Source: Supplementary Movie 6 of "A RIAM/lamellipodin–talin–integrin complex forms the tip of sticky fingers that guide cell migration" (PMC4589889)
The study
The authors use bimolecular fluorescence complementation (BiFC) in living cultured cells to image where the adaptor protein RIAM and integrins come together, and test how this relates to talin, a protein that binds integrin tails, and to cell protrusion.

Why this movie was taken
It compares the BiFC signal with talin. U2-OS cells express RIAM fused to one half of Venus, integrin αIIbβ3 with the other half on its α subunit tail, and mCherry-talin. They were plated on fibrinogen for 2 h, then filmed by TIRF microscopy, which shows only the part of the cell close to the glass. Green is BiFC (the Venus halves brought together); red is talin; yellow is overlap. Left: part of a cell, with a white box at its edge. Right: the boxed region, containing a finger-like protrusion, magnified as talin alone (grey), BiFC alone (grey) and overlay. Live TIRF imaging in this study used 5 s intervals; no clock is printed. Scale bar 5 µm (left panel).

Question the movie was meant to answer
How do the positions of the talin and BiFC signals compare over time at the cell edge and in the magnified protrusion?

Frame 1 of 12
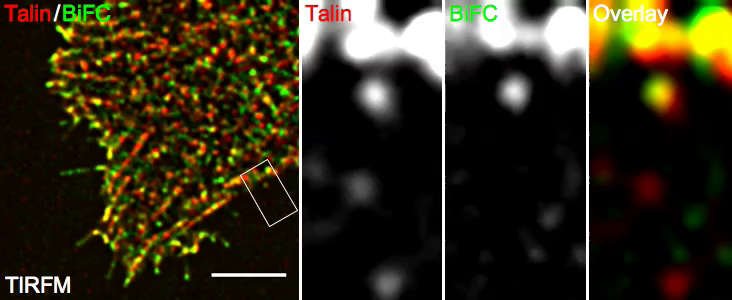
The cell is gripping fibrinogen through αIIbβ3 integrin, whose short cytoplasmic tails must be engaged from inside to switch it on. Talin does this by binding the β3 tail and, through its rod, linking the integrin to actin. RIAM, an effector of the small GTPase Rap1, is known from other work to bring talin to the membrane and to bind Ena/VASP proteins, which promote actin elongation, so it could couple integrin activation to protrusion. BiFC signal marks where RIAM and αIIb came close enough for the Venus halves to join; because that joining is generally stable, the signal can outlast the original encounter. The movie asks whether talin travels with these complexes.

At this moment, BiFC and talin share much of the cell margin, with BiFC prominent along several thin projections and at their ends. Talin dominates many elongated streaks behind the edge, probably maturing adhesions tied to actin bundles. In the boxed region, one compact spot containing both signals sits just ahead of the bright margin, its two signals largely overlapping. It is probably the tip of a short finger whose shaft is too faint to see. Dimmer talin and BiFC spots farther out do not coincide and may be background.

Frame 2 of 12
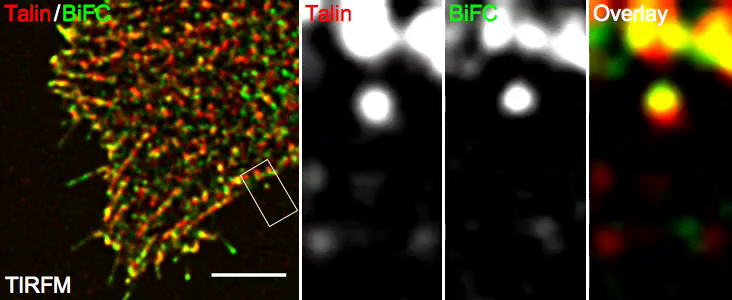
The spot ahead of the margin brightens in both signals together: its talin and its BiFC each rise by about 75%, and they still largely coincide. Joined Venus takes far longer than one interval to become fluorescent, so the BiFC gain cannot be new pairing of RIAM with integrin. The tip probably came closer to the fibrinogen, or ready-made complexes moved into it. Closer contact alone would brighten talin equally, so this step gives no sign that talin was recruited selectively. Both centres sit about 0.1 µm farther from the margin, so the finger may have begun to extend, but one small step cannot establish growth. Talin's centre lies about 0.1 µm beyond that of BiFC on the outer side. That could be talin not paired with RIAM–integrin complexes, or slight motion between channel exposures, so it does not show that talin arrives first.

The dim spots farther out have rearranged independently in the two channels, which supports the earlier reading of background. Elsewhere, BiFC remains prominent along the thin projections, some of which have changed angle or reach, while talin-rich streaks behind the edge largely persist, consistent with anchored adhesions.

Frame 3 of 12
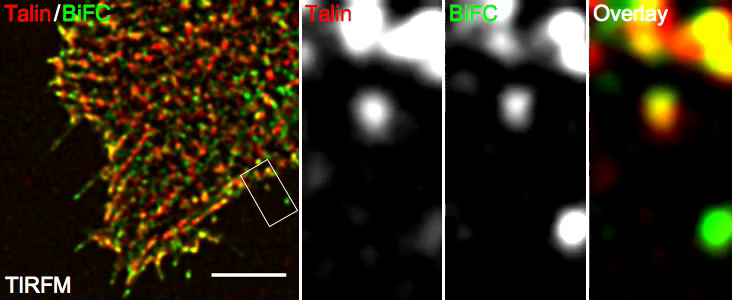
A BiFC-rich structure, probably the tip of another thin protrusion, has entered the TIRF zone about 2 µm beyond the margin. It becomes bright within one frame, with only a faint talin patch at the same place. Venus halves generally take minutes or longer to join and become fluorescent, so the cell probably brought in ready-made RIAM–integrin complexes, by a finger extending, swinging or dipping toward the glass. With no visible shaft, a vesicle or membrane fragment is also possible. The BiFC signal can therefore be strong where talin is scarce. The faint signals noted nearby earlier may have belonged to this structure, so calling them background is now less secure.

The original spot keeps both signals; each dims by only about a tenth, so most of the last interval's shared gain remains and talin and BiFC again change in step, as height above the glass would make them do. Its centres shift outward again by about 0.1 µm, with talin still about 0.1 µm ahead, which modestly supports slow extension. At the margin, BiFC thins along one stretch where talin persists.

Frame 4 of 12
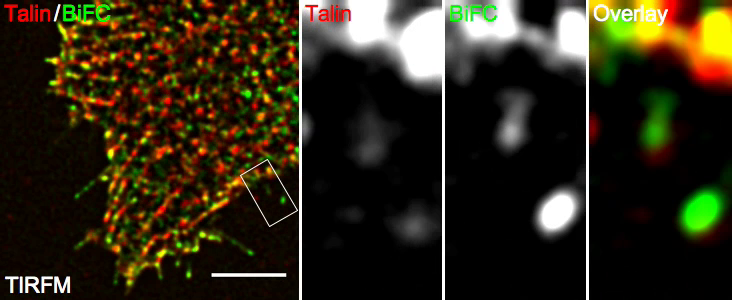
The cell now seems to be extending the boxed finger: its tip moves outward by roughly 0.4 µm, faster than before, and BiFC stretches back from it toward the margin. This supports the earlier finger reading, probably with actin polymerisation pushing the membrane and RIAM–integrin complexes lining the shaft as well as the tip. Talin drops sharply and spreads while BiFC fades less, so the complexes persist with little talin. Talin may have detached as the tip advanced, or part of the finger may have lifted from the glass; lifting alone should dim both signals similarly.

The distal BiFC structure elongates and shifts about 0.3 µm, partly back toward the cell, so it is mobile rather than firmly anchored. Faint talin lies about 0.2 µm outside BiFC there and at the finger. The two signals register to within about 0.06 µm over the rest of the cell, so fixed misalignment is too small to explain this. Motion between exposures or talin sitting ahead of the complexes both remain possible, and talin this dim is hard to place. Elsewhere, one BiFC-rich projection becomes prominent while another fades, consistent with fingers moving relative to the TIRF zone.

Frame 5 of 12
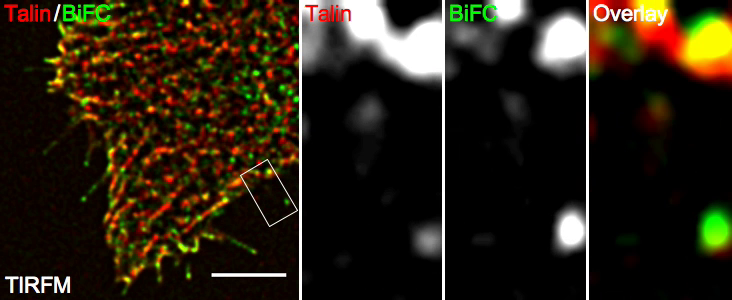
The boxed finger has lost its advance: the brightest parts of both signals now lie about 0.4–0.5 µm closer to the margin, with only a faint trail where the tip was. The cell may have retracted the finger, or its outer part may have lifted or swung out of the TIRF zone, so the previous step was not sustained extension. BiFC falls sharply while talin stays weak but becomes more compact, the reverse of the last interval. Because joined Venus halves rarely separate, the complexes probably moved out of view, though lifting alone does not explain the retained talin.

The distal BiFC structure moves about 0.3 µm back outward, and its modest talin patch moves with it and brightens slightly. This shared motion suggests the talin belongs to the structure rather than the background. Talin's outward offset shrinks to roughly 0.1 µm at both sites; a gap that changes from frame to frame argues against fixed misalignment, but it is close to what such dim signals can resolve. At the margin, BiFC thins again where talin remains, and elsewhere thin BiFC-bearing projections appear or change angle.

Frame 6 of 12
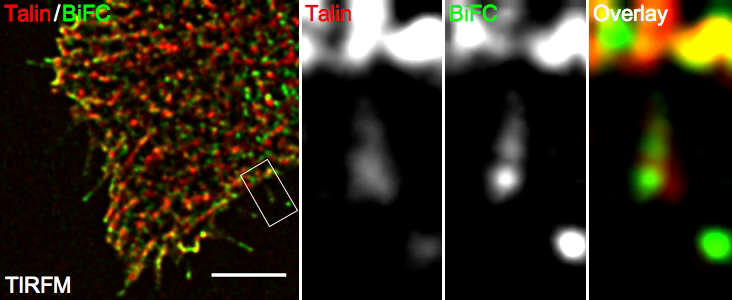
The boxed finger is back against the glass and reaches farther than before, with RIAM–integrin complexes concentrated at its tip and trailing along its shaft. The BiFC peak now lies about 1.1 µm beyond its last position and roughly 0.6 µm beyond the earlier maximum. If frames are 5 s apart, that jump is fast for actin-driven growth alone, and newly joined Venus would not fluoresce so soon. An existing finger therefore probably dropped or swung back into the TIRF zone, perhaps also growing, which makes the last note's retraction less likely than lifting.

Talin also increases but stays diffuse, spreading as a wedge along the shaft and to one side of the tip, without matching the compact BiFC peak. This sideways offset differs from the earlier outward one, so fixed misalignment cannot explain it all; finger motion between channel exposures could.

The distal structure stays BiFC-bright while its talin dims, and BiFC strengthens at one margin patch where talin is weaker.

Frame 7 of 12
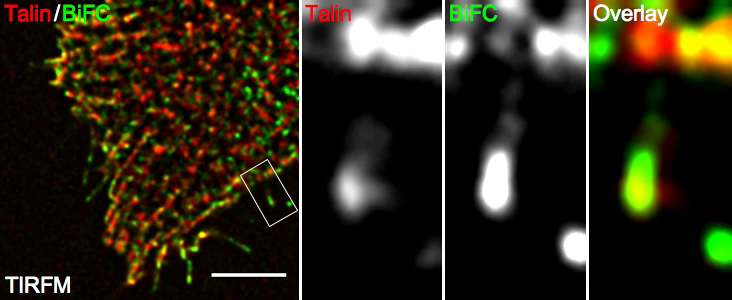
The finger's outer segment now appears pressed against the fibrinogen, and talin has gathered there with the RIAM–integrin complexes. BiFC brightens into a rod nearly 1 µm long, while talin's diffuse wedge condenses into a peak overlapping the rod's outer half. This is the closest match at the tip since early in the movie, and it fits talin joining or being retained by complexes already there. New contact with the glass could also brighten both signals.

The rod reaches about 0.2–0.3 µm farther out, so modest growth is possible, though its greater brightness exaggerates its length. The shaft nearer the cell dims in both signals, which suggests that it bows off the glass or that complexes shifted tipward. A weak talin lobe still lies beside the tip, perhaps left by motion between exposures.

The match remains local: the distal structure keeps strong BiFC as its talin fades further, and the margin has one BiFC patch with little talin beside a talin-rich stretch with weak BiFC.

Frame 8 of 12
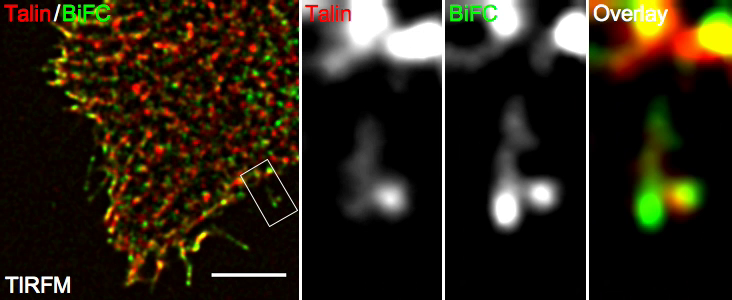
The finger's talin has shifted off the main tip to a second contact about 0.5 µm to its side, where it coincides with a new spot of RIAM–integrin complexes. The main tip keeps strong BiFC with only weak talin, so last frame's match there was brief. The side spot lies where a weak talin lobe already sat, so that lobe was probably a real side branch or neighbouring finger, not a product of motion between exposures as I suggested.

The distal BiFC structure has vanished from its former site. It may have moved about 0.9 µm inward to become the side spot, or left the TIRF zone. Either way, new Venus could hardly mature this quickly, so existing complexes probably moved into view.

The main tip reaches only slightly farther, while its shaft reappears faintly in both signals, consistent with renewed closeness to the glass. At the margin, BiFC now fills part of the formerly talin-rich stretch, with talin spreading beyond it.

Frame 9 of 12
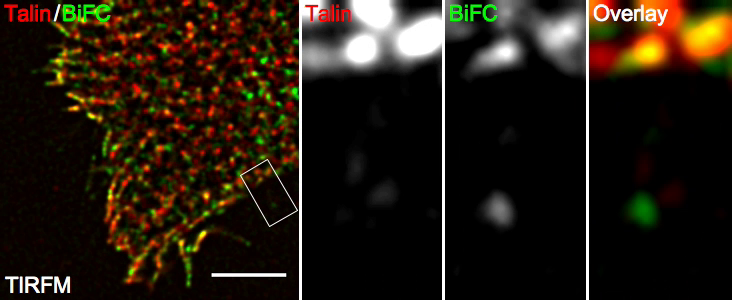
The finger is losing contact with the glass along most of its length, probably by lifting, while RIAM–integrin complexes at its main tip stay within the TIRF zone. That tip's BiFC dims but moves only about 0.1 µm, so the finger has not withdrawn. The shaft nearly disappears in both signals, consistent with it bowing upward as the tip stays near the fibrinogen.

The tip now has almost no talin, so BiFC again persists where talin is scarce. The side contact shows the reverse: its BiFC vanishes and a faint talin patch remains, so last frame's match there was also brief. Because joined Venus is stable, those complexes probably moved or lifted away rather than came apart; the residual talin is too weak to show a separate anchored pool.

At the margin, by contrast, talin and BiFC now meet in a compact spot about 0.4 µm outward of the earlier bright patch, perhaps a small edge advance or a new contact. Several projections elsewhere along the cell edge also carry both signals.

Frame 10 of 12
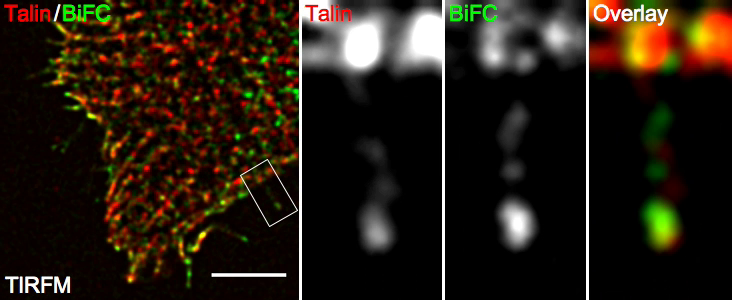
The finger settles back onto the fibrinogen, and its tip regains talin together with RIAM–integrin complexes. Both signals brighten strongly there within one interval and their peaks nearly coincide, with talin reaching slightly farther outward. Renewed closeness to the glass explains the joint rise and the reappearing shaft, and supports last frame's lifting interpretation. Talin rises from almost nothing, so some recruitment is also possible; the BiFC gain is too fast for newly joined Venus to have matured.

The tip sits about 0.3 µm from its last position, partly outward and partly toward the side contact, so the finger probably swung as well as possibly extending. Along the shaft, BiFC beads alternate with weak talin patches rather than matching them, so the close match is confined to the tip.

At the margin, talin stays concentrated where it was while BiFC weakens and breaks into spots around it, so that match was also short-lived.

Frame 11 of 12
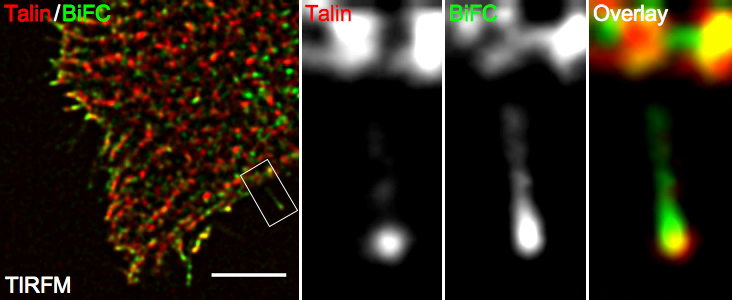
The finger now lies more evenly along the fibrinogen, with RIAM–integrin complexes lining its shaft while talin concentrates at the tip. The separate BiFC beads become a nearly straight, continuous shaft ending in a bright teardrop, which suggests they were parts of one finger at uneven heights rather than distinct clusters. Talin instead condenses into a brighter, rounder tip spot as its shaft patches fade. Closer contact alone should brighten talin along the shaft too, so talin is probably being recruited or retained selectively at the tip, perhaps where integrins engage fibrinogen.

The tip shifts about 0.2 µm, partly sideways, so swinging and slight extension both remain possible. Tip overlap has now lasted two frames, with talin's centre again about 0.15 µm farther out. That is more than the fixed offset between channels (0.06 µm or less), but the outer limits of the two signals differ by only about 0.05 µm, so much of it may reflect BiFC trailing back into the shaft.

At the margin, BiFC strengthens over one talin-rich patch but also bridges a talin-poor gap. Outside the box, a long curved projection fades in both signals, consistent with lifting.

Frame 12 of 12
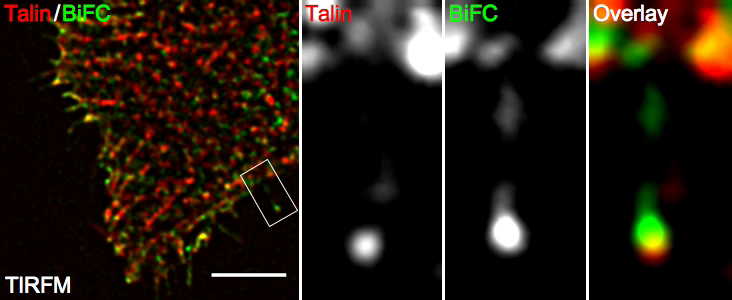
The finger swings about its base, carrying talin and RIAM–integrin complexes together at its tip. Both tip signals shift about 0.3 µm sideways with almost no outward gain, while the BiFC segment near the margin barely moves. A tip this mobile is unlikely to be firmly anchored, which weakens my suggestion that talin was held there by fibrinogen-engaged integrins. The middle of the shaft disappears in BiFC, probably because it bows off the glass.

Tip overlap has now lasted three frames, with talin's centre still slightly less than 0.2 µm beyond that of BiFC and its outer limit about 0.1 µm beyond. Motion between exposures would mainly displace it sideways, so talin may be enriched at the extreme tip, although this is near the resolution limit. A faint talin patch stays put beside the shifted finger, within about 0.15 µm of the earlier side contact, where weak talin has lain since that contact lost its BiFC. It may be a small residual contact rather than part of the shaft.

At the margin, talin intensifies at one patch as BiFC weakens there, and the BiFC bridge breaks up. Across the movie, talin and BiFC meet repeatedly but locally, and BiFC often persists where talin is scarce. BiFC across the cell has meanwhile fallen to about half its starting level, probably largely by bleaching, while talin has lost about a quarter, so the growing dominance of talin in the cell body need not mean that complexes have left it.

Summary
To switch on αIIbβ3, talin binds the β3 tail and links it to actin; RIAM is known from other work to help bring talin to the membrane. BiFC reports where RIAM and αIIb met, but joined Venus is effectively irreversible (PMC6597557), so it tracks complexes better than it times their assembly. If the frames shown are consecutive (5 s apart), the movie spans about 55 s. At 0 s, one spot ahead of the margin carries both signals, which brighten together at 5 s. It lengthens at 15 s, partly disappears at 20 s, and reappears about 1 µm farther out at 25 s, roughly three times the step per frame of a growing finger in the companion LifeAct movie, so an existing finger probably lifted and settled again. Talin joins the BiFC-rich outer segment at 30 s, is weak there by 35–40 s, and returns at 45–55 s. By the end, the BiFC tip lies about 1.9 µm beyond the starting spot, suggesting net extension if it is the same finger. Behind the edge, talin-rich streaks persist, while other BiFC-bearing projections appear, swing and fade.

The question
Talin and BiFC share the cell edge and the finger, but their match is local and intermittent. The tip signals largely overlap in frames 1–3, 7 and 10–12. BiFC outlasts strong talin in frames 4 and 8–9, and it lines the shaft in frame 11 while talin gathers at the tip. At the margin, shared spots adjoin patches dominated by either signal, and these change between frames. In frames 10–12 talin's centre lies 0.15–0.2 µm beyond that of BiFC, more than the fixed offset between channels (0.06 µm or less), but their outer limits differ by 0.1 µm at most. Across the cell, overlap declines as BiFC falls by about half and talin by about a quarter; bleaching probably explains much of this, so it is not evidence that the proteins part. The movie answers the positional question partly. One finger, height changes in TIRF and BiFC fading limit it, and it cannot show whether talin or RIAM–integrin complexes arrive first.

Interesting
Even at the start, before BiFC fades, talin-rich streaks carry less BiFC relative to talin than the cell edge does, and thin projections are often BiFC-rich. RIAM–integrin complexes may favour protrusions and become scarcer as adhesions mature. The companion vinculin movie fits: its fingers are rich in BiFC with little vinculin, and its vinculin-rich adhesions carry little BiFC. RIAM is reported as enriched in nascent and sparse in mature adhesions (PMC12871151), and actomyosin force releases RIAM from talin in vitro (PMC7305319). I am moderately confident of the pattern but not of the cause. Following new adhesions with vinculin and total integrin in the same cell would test it.

The finger's tip swings while parts of its shaft vanish and return, so it may probe the fibrinogen before anchoring. I am fairly confident of the sideways motion, less so of the lifting. BiFC at a tip does not itself show that integrin has gripped: in the companion movie of the D119A integrin, made to test complexes without ligand engagement, finger tips still carry it. A membrane marker with multi-angle TIRF would separate height from recruitment, and comparing fibrinogen with a non-ligand surface would test probing.

Talin returns to the finger's tip and sits slightly beyond BiFC, perhaps as a pool carried by transport or held by engaged integrins. In other filopodia of U2-OS cells, talin is needed for integrin activity at the tips (PMC8456781). Confidence is low, because the offset is near the resolution limit. Simultaneous two-channel imaging, talin photobleaching, and a talin mutant unable to bind β3 would test this.

